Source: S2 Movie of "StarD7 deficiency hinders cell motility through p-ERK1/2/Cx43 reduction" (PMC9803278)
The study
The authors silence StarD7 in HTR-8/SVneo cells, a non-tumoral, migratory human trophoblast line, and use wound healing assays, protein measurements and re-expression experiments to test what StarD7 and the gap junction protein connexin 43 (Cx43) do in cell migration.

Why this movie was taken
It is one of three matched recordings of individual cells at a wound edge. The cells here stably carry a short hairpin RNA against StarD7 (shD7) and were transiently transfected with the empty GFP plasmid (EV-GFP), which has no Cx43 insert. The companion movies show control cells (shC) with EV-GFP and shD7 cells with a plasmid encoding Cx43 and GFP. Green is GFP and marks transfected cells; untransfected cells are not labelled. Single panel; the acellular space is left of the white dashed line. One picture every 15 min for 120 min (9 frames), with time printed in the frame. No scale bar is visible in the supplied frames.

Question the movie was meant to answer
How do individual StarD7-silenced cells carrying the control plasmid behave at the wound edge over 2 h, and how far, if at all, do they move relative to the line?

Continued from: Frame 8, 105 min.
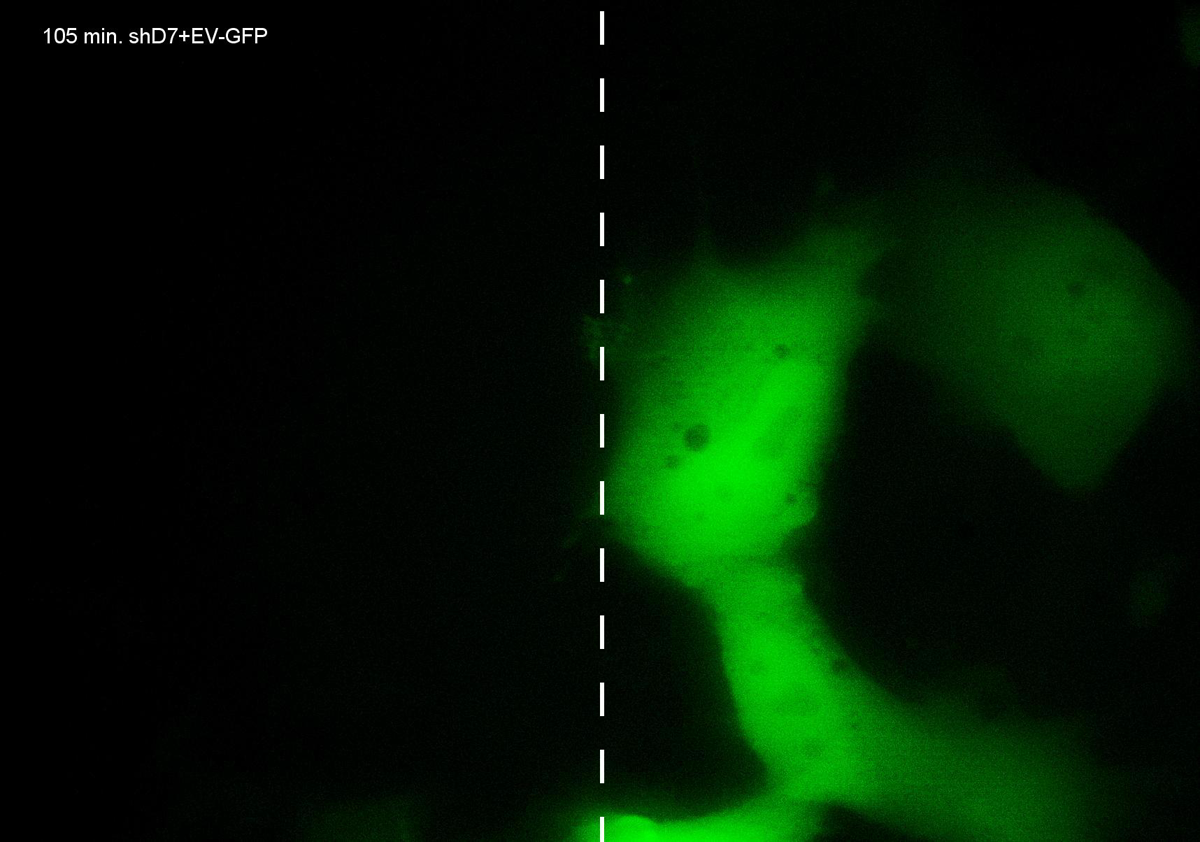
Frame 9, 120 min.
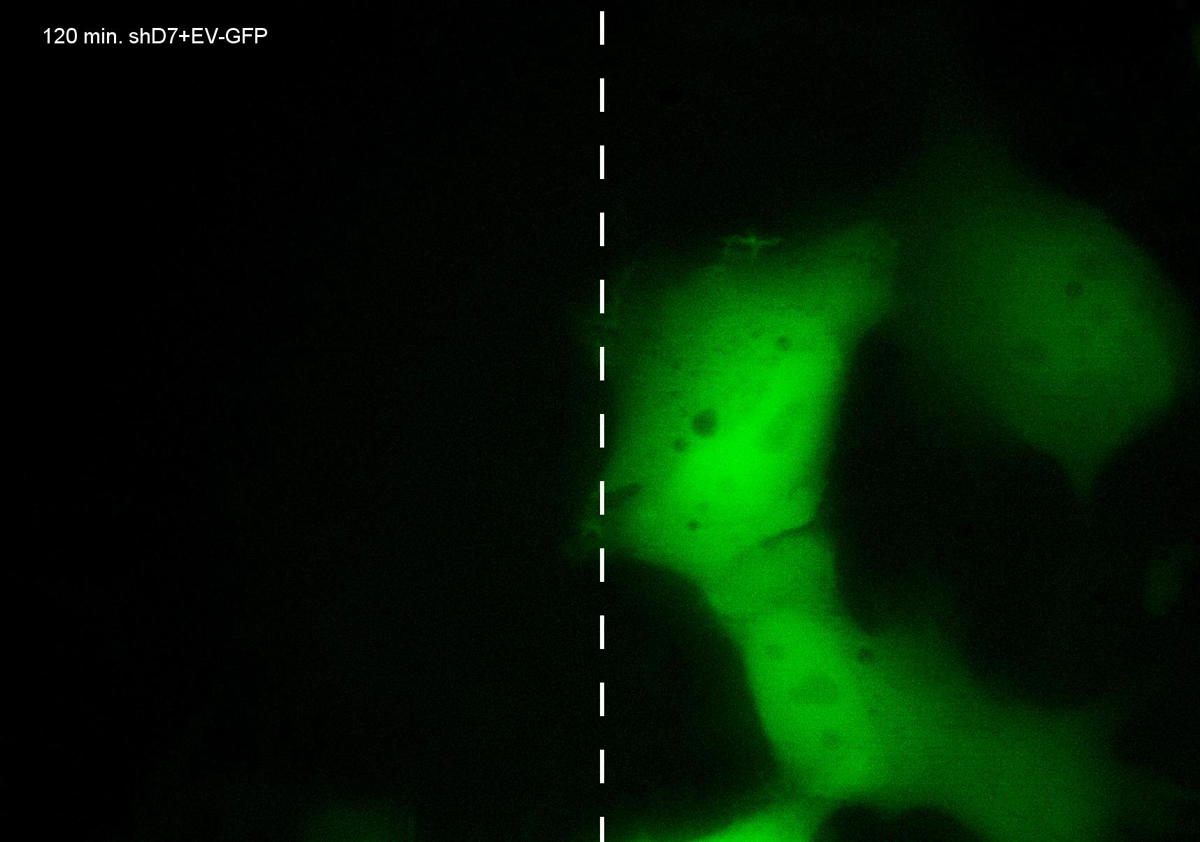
The silenced cell ends the two hours spread along the edge rather than moved into the wound. Its upper flank edges forward again and now lies nearly parallel to the line, with a frayed margin just beyond it. Its lower corner partly refills toward the line with a few short fine processes, so the loss at 105 min was one phase of a protrusion-retraction cycle. The nucleus does not follow: it stays about where it was 15 minutes earlier, while the large dark compartment moves slightly farther back and up beside it, an organelle movement rather than a retreat of the body. Protrusions probably form without stable, load-bearing adhesions.

Short crossed fibres now stand out along the upper edge, probably filopodia or retraction fibres, and the rear flank smooths into a taut edge.

At the link, a sharp dark seam marks a cell boundary over the rear half of the contact, favouring apposition over a cytoplasmic bridge. The sheet below the seam surrounds one end of the lower cell's nucleus, which supports my view that it is that cell's cytoplasm, although on the wound side the seam fades and overlap remains possible. The lower nucleus has moved farther from the wound.

This movie shows activity without migration; attributing that to StarD7 loss or low Cx43 requires the companion movies.

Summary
Wound-edge trophoblasts advance when actin-driven protrusions form adhesions that bear load and actomyosin then pulls the body after them. In this StarD7-silenced cell, GFP shows repeated protrusion and reshaping, but the nucleus does not follow.

At 0 min the cell lies obliquely along the edge, with a hair-like filament across the line. By 15 min the whole field has shifted away from the wound, probably by drift. From 30 min the upper wound-facing flank broadens, and at 45 min a ragged sheet replaces the upper process. At 60 to 75 min a fan of fibres probes the wound while an upper process and the link to the lower cell persist, so no single front dominates. By 90 min the flank is spreading toward the line; at 105 min the lower corner withdraws while the upper flank keeps spreading, and the corner partly refills by 120 min. The cell ends broader and nearly parallel to the edge. The link changes from a neck to a contact with a sharp seam, as the lower cell's nucleus moves up toward it and away from the wound. Failed adhesion or divided tension could explain the stalling, but neither was measured.

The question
The silenced cell stays at the edge, protruding and retracting, without net advance. Its nucleus steps back by about a fourteenth of the cell's length in the first 15 min, with everything else in the field, and then stays within a few percent of that length. Its upper flank gains about a tenth of the cell's length toward the wound, but its lower corner ends farther back than it began. Fine processes reach farthest at 0 min and again at 60 to 75 min, about a third of the cell's length past the line.

In the companion movies the body does follow: over the same 2 h the bright body of the control cell moves toward the wound by about half its own width and comes to straddle the line, and that of the Cx43-expressing silenced cell moves by nearly its full width and crosses it. The contrast fits the idea that StarD7 loss stalls migration and Cx43 relieves it. It rests on one cell each, however, and this cell alone is visibly joined to GFP-positive neighbours, which could also hold it. No scale bar or fixed reference is available, so distances are relative.

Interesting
1. The silenced cell spreads its upper flank toward the wound while its nucleus stays put (30 to 120 min). Protrusion may be uncoupled from traction. The mismatch is fairly certain, the mechanism is not. Test with paxillin and F-actin imaging, traction force microscopy and substrate beads to remove drift.

2. The link to the lower cell narrows at 30 min, carries continuous GFP at 60 min and shows a sharp seam at 120 min. The cells may remodel an adhesive contact that restrains them. I am moderately confident of apposition, less so of restraint. Test with membrane and cadherin markers in confocal stacks, then laser-cut the contact and watch for recoil or advance.

3. The large GFP-excluding compartment slides up beside the nucleus from 45 to 120 min while the nucleus barely moves. It could be a vacuole or lipid droplet carried by the cytoskeleton as the cell reshapes, or displaced by slight nuclear rotation. The movement is clear; its identity and any link to StarD7 are guesses. Test with neutral-lipid, lysosomal and nuclear dyes, comparing shD7, shC and StarD7-rescued cells.

